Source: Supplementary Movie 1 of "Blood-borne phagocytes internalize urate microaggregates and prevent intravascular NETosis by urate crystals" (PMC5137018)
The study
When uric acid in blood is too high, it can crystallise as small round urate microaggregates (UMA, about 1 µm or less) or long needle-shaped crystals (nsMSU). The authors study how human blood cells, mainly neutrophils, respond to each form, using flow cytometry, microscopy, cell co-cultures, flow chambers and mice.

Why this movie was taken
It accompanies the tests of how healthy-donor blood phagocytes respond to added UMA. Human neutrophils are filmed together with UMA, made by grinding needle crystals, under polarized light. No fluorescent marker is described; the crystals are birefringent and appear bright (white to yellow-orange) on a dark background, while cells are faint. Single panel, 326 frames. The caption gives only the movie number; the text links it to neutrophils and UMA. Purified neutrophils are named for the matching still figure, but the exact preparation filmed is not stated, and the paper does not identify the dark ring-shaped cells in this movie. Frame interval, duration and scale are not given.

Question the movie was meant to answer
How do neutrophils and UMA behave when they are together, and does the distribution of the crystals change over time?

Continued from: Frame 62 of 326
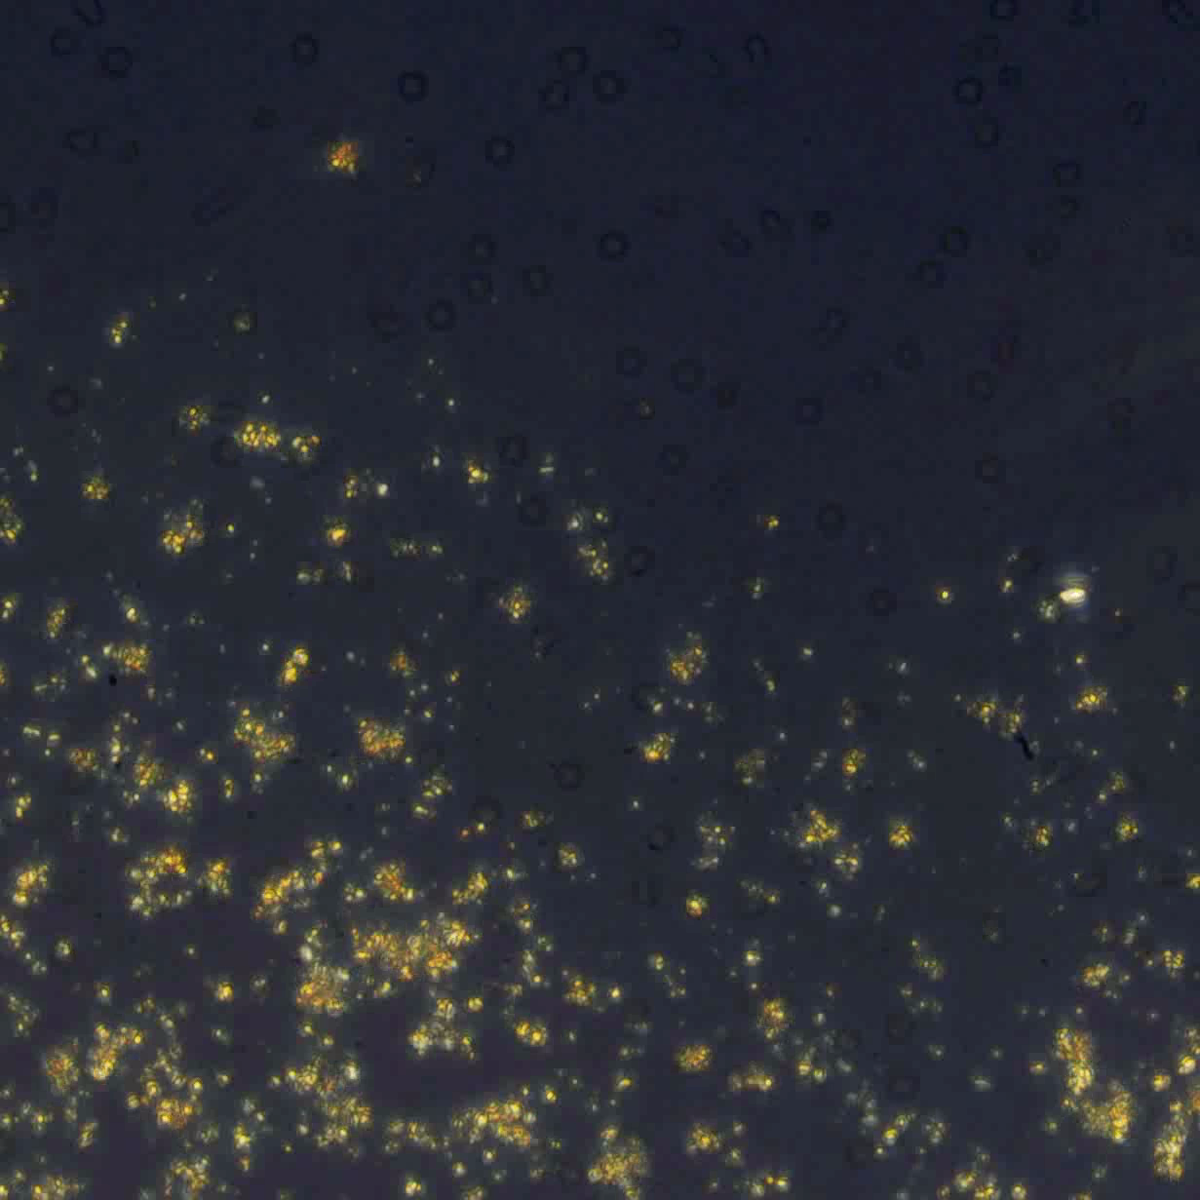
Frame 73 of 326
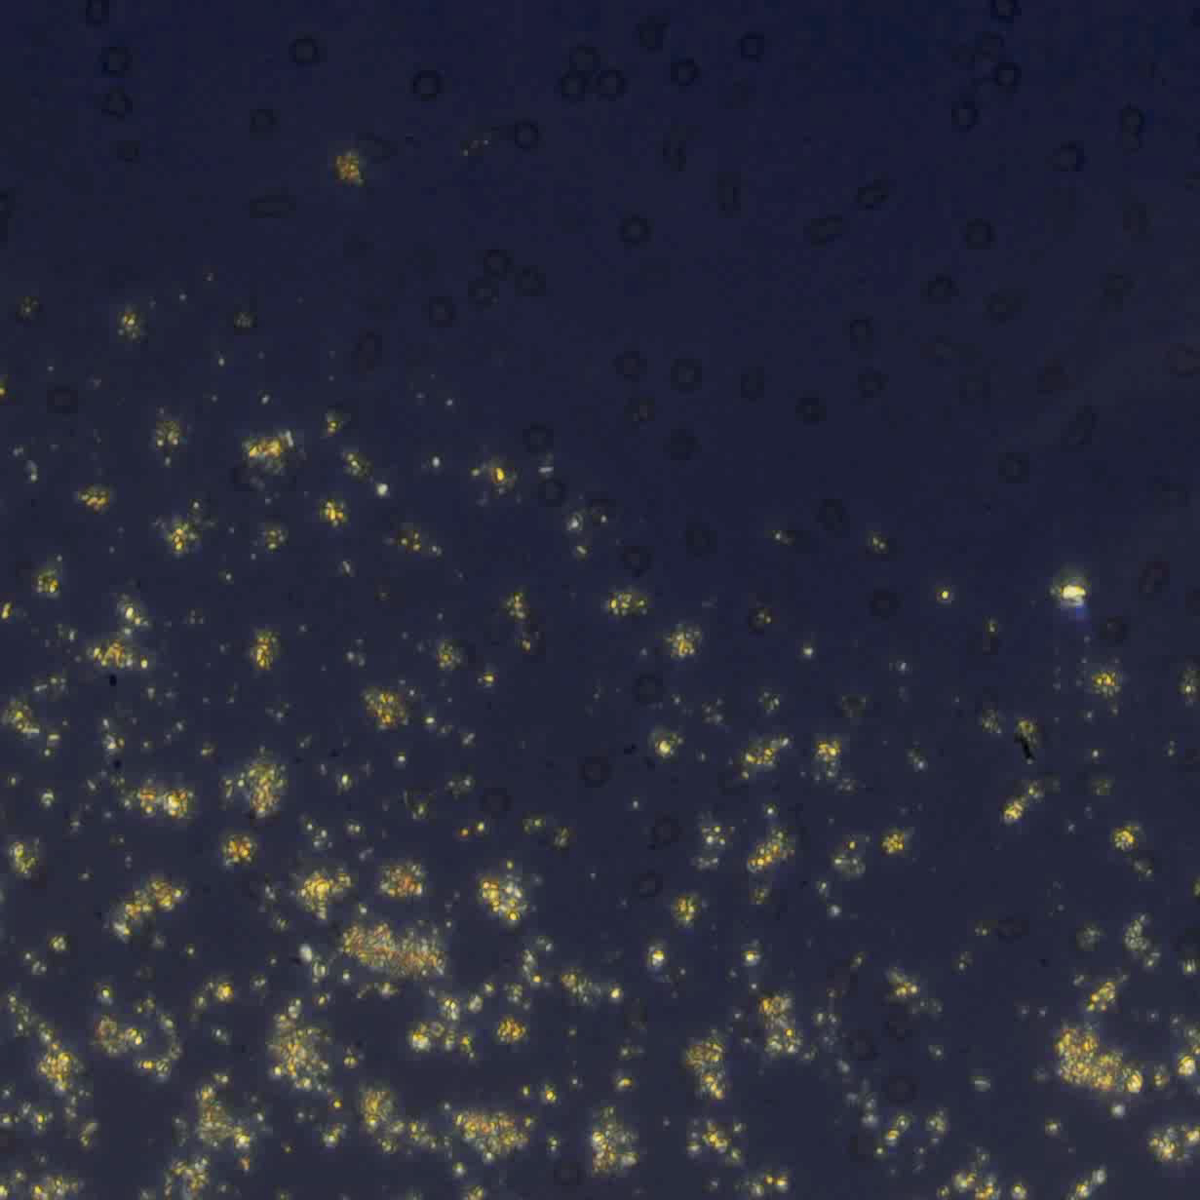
Phagocytes under the urate probably keep starting, stopping and choosing direction independently. In the dense area, one cluster about the size of a loaded neutrophil first tightens almost in place, then travels steadily toward the densest grains by roughly one and a half ring-cell diameters. Its neighbour creeps the opposite way throughout, while several single grains nearby stay fixed. Opposed movement with a delayed start is hard to obtain from flow or from grains merely sticking together.

The two lobes of the large patch now separate: the upper row stays and tightens, while the lower lobe draws away, fastest at first, and joins loose grains beyond it. Shared urate is thus being redistributed, not just piled up. The loop with a dark centre closes early into a slanted band, so its gap was temporary and is weak evidence for a cell body. The isolated carrier advances another half ring-cell diameter beside a dim cell-like outline, which may be a separate cell.

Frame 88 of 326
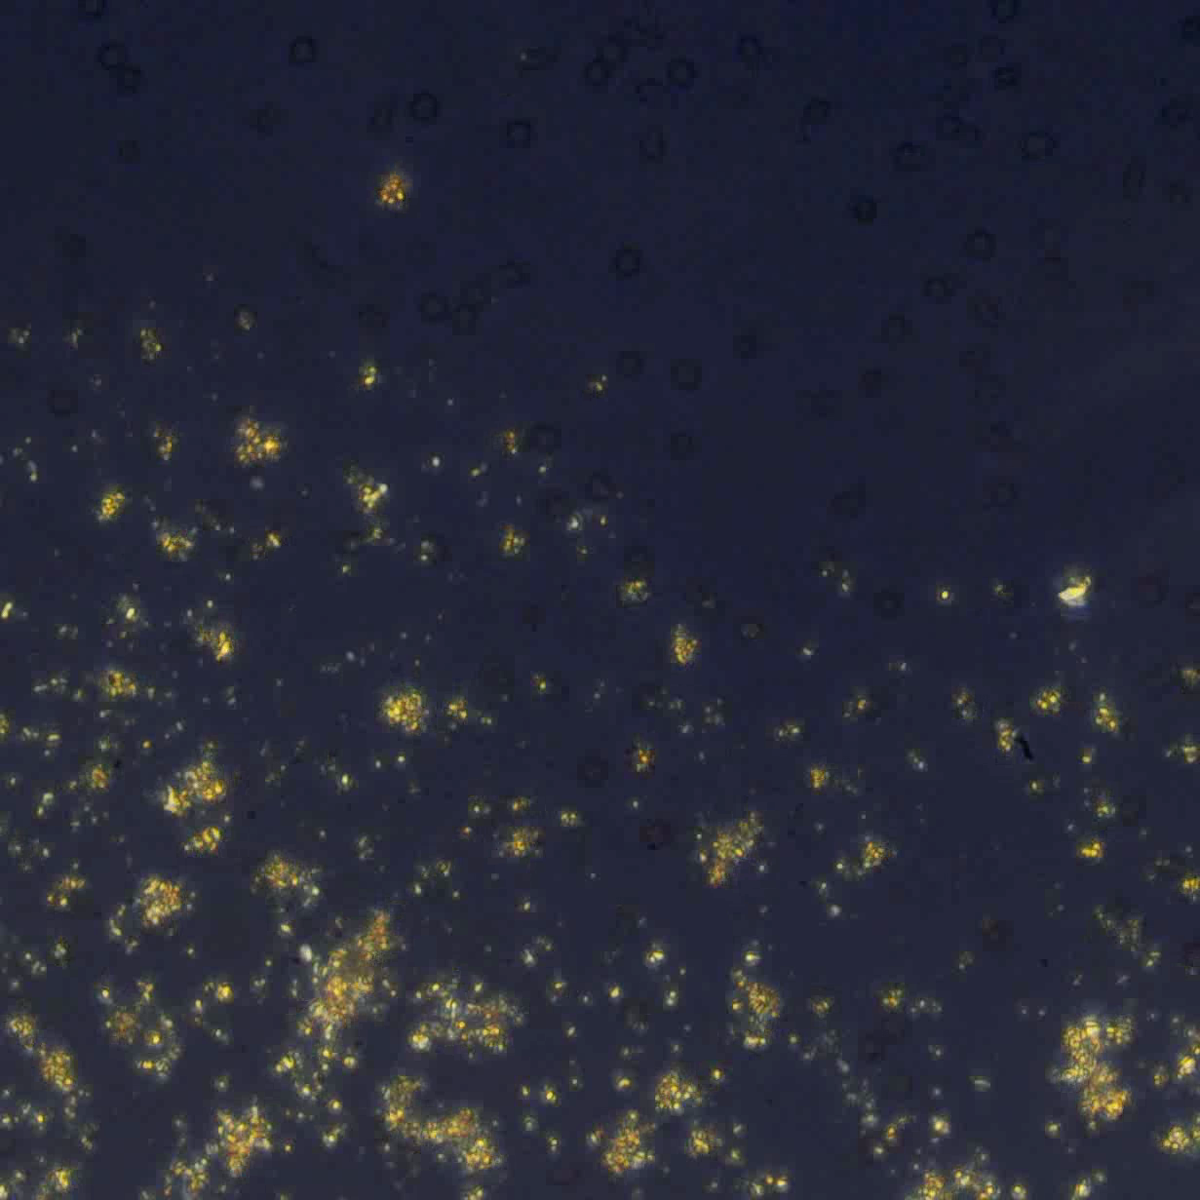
Phagocytes hidden under the urate are probably bringing divided loads back together, so the recent separation of the large patch was temporary. Its upper row first draws in and swings upright, then joins a small cluster above and grains from the loosened lower lobe. By late in the interval it is one slanted band, with a looser remnant left behind. Several attached cells pulling unevenly could turn a mass this way; grains sticking together could help hold it, but a bright grain beside it stays put, arguing against shared flow. Nearby, a large cluster creeps over to its smaller neighbour and meets it, while a chain compacts into a rounded cluster.

The isolated carrier is nearly still at first, then speeds up and covers about one and a half ring-cell diameters, narrowing on the way and rounding again at the end. That sequence strengthens the case for a crawling neutrophil. It leaves the dim outline behind, so that was probably a separate cell.

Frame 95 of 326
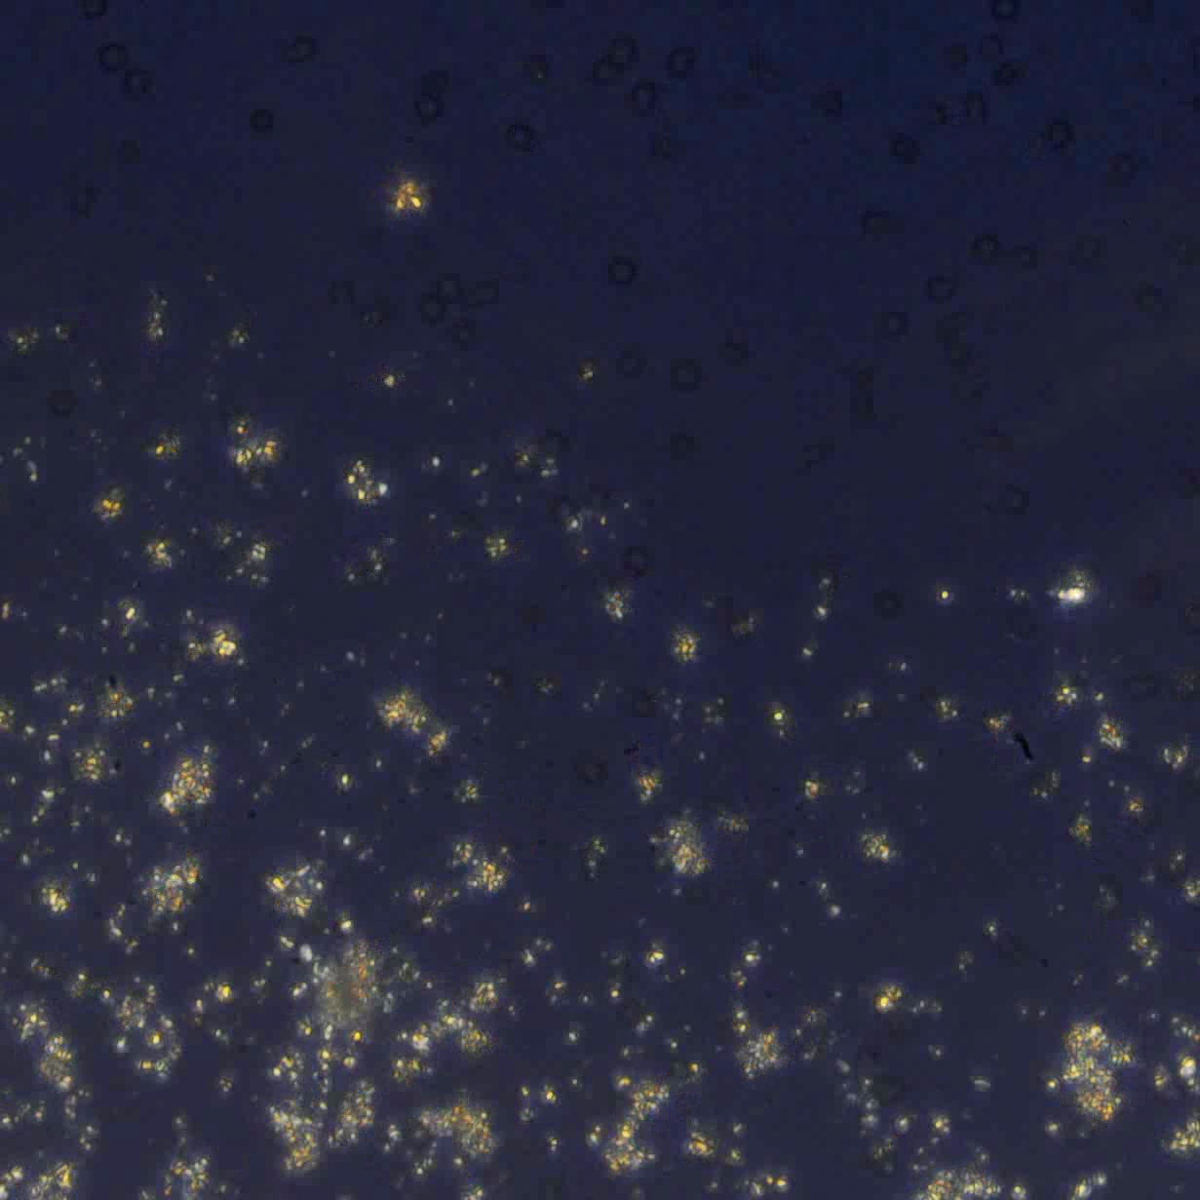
Several phagocytes, still hidden, probably keep pulling the slanted band inward until it heaps up off the surface. The band first steepens and narrows, then shortens quickly into a roundish mass whose grains blur into a haze. Grains right beside it stay sharp, so the mass has probably thickened or lifted out of focus as its attachments let go. The haze precedes the late bluish-white tint across the field and does not by itself show urate dissolving. Cohesion between grains could help hold the heap together.

Nearby, an elongated slanted cluster rounds up within a few steps while shifting sideways by more than a ring-cell diameter, as a retracting, loaded neutrophil would. A small cluster closes onto a larger neighbour, while the arched group beside the heap loosens and splits, so gathering and dispersal still run side by side. The isolated carrier continues, slower than before, by about half a ring-cell diameter.

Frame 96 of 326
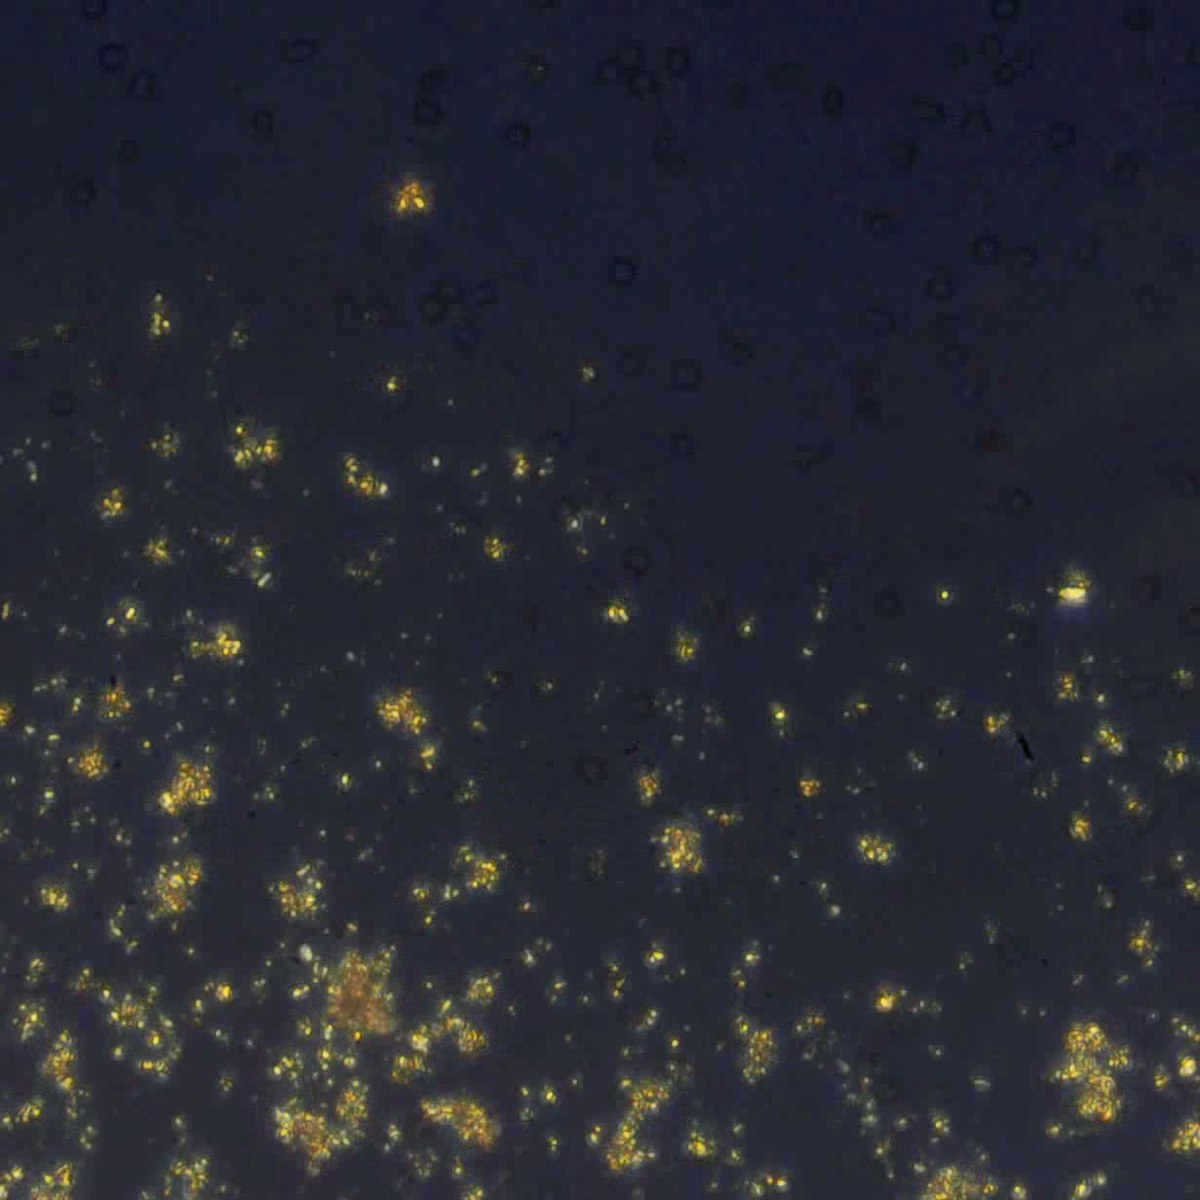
The blurred heap holds together over this single-frame step, so whatever phagocytes lie within it have probably kept their shared load. It shifts by about half a ring-cell diameter and broadens at its base, while loose grains on one flank now lie against its edge. It stays hazy while the bright grain beside it remains sharp and in place, which supports a thickened or lifted mass. The haze cannot show whether any urate is inside cells.

Below the heap, two upright clusters now meet at their bases, and a straggling neighbour has tightened into a slanted oblong, as expected if attached cells pull grains inward, although grains sticking together could contribute. Elsewhere a small cluster separates from its larger partner, so exchange still runs both ways. The isolated carrier hardly moves. The warmer tint spans crystals and background, so it shows no new urate; the ring-like cells still carry no obvious load.

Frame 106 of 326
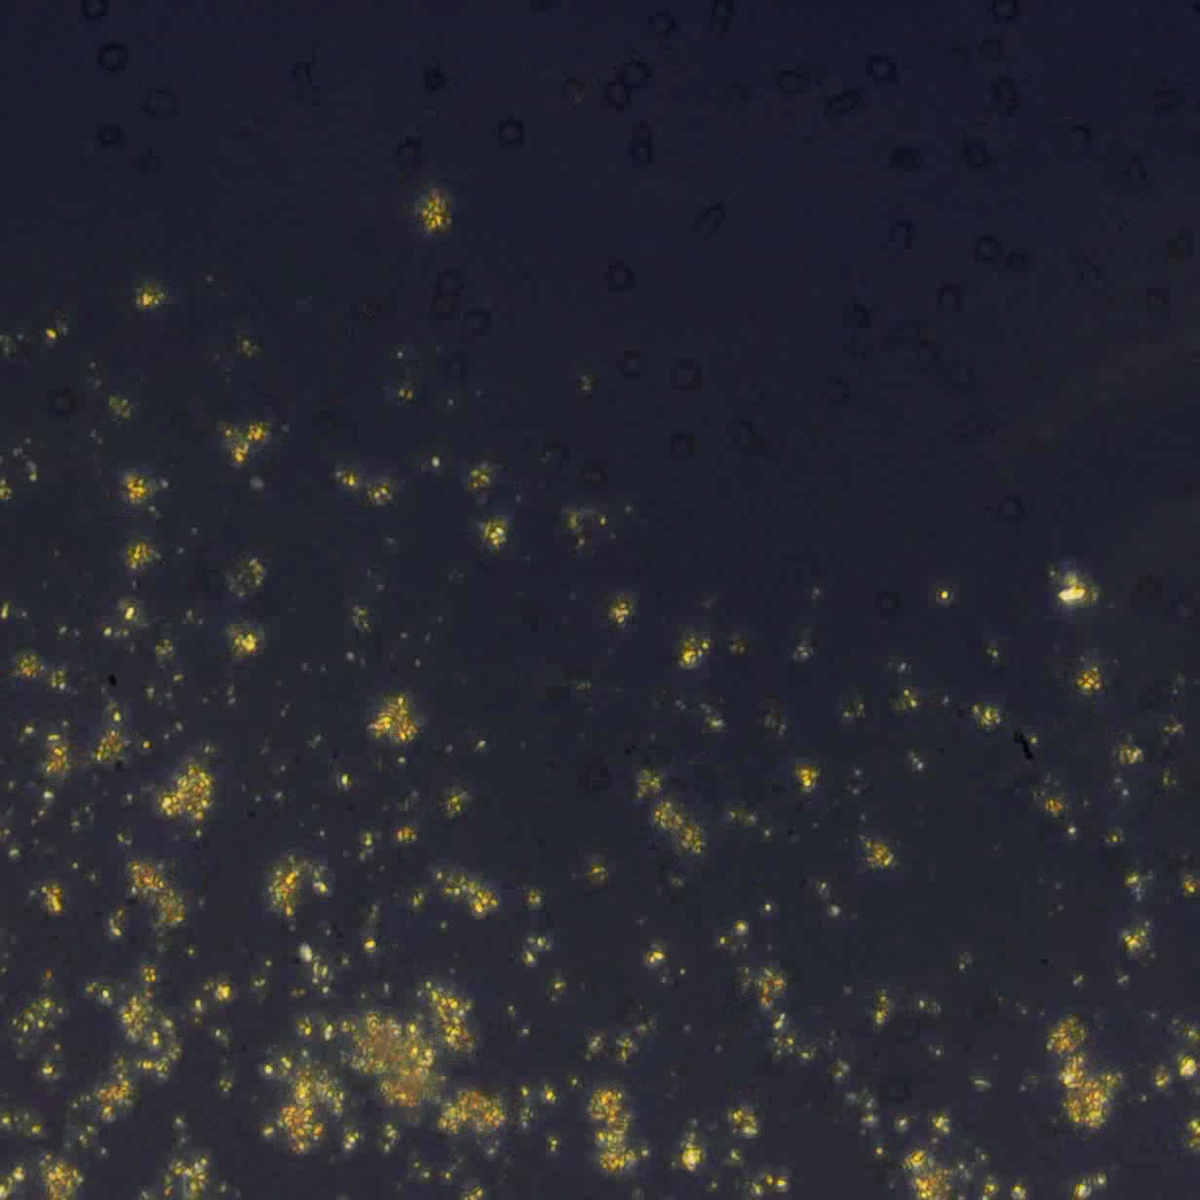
The phagocytes hidden in the heap are probably still pulling it along, now together with a neighbouring load. The heap tilts and slides past the bright grain, which stays put, by about two ring-cell diameters. Partway through it meets the arched group at its flank, then broadens, and by the end it is lower and wider, with some grains sharp again. Part of it has therefore probably settled back toward the surface, so the lift was at least partly reversible. Grain-to-grain sticking may help keep the mass together.

Nearby loads keep changing shape separately. One cluster stretches into a two-lobed column and then tilts; another bends into an arc before thickening at one end; a third strings out into a curved chain, then shortens. Such bending and recoil fits cells extending and retracting beneath attached grains, though no cell outline is resolved. The isolated carrier resumes, advancing almost one ring-cell diameter while becoming compact; single grains elsewhere hold still, again arguing against flow.

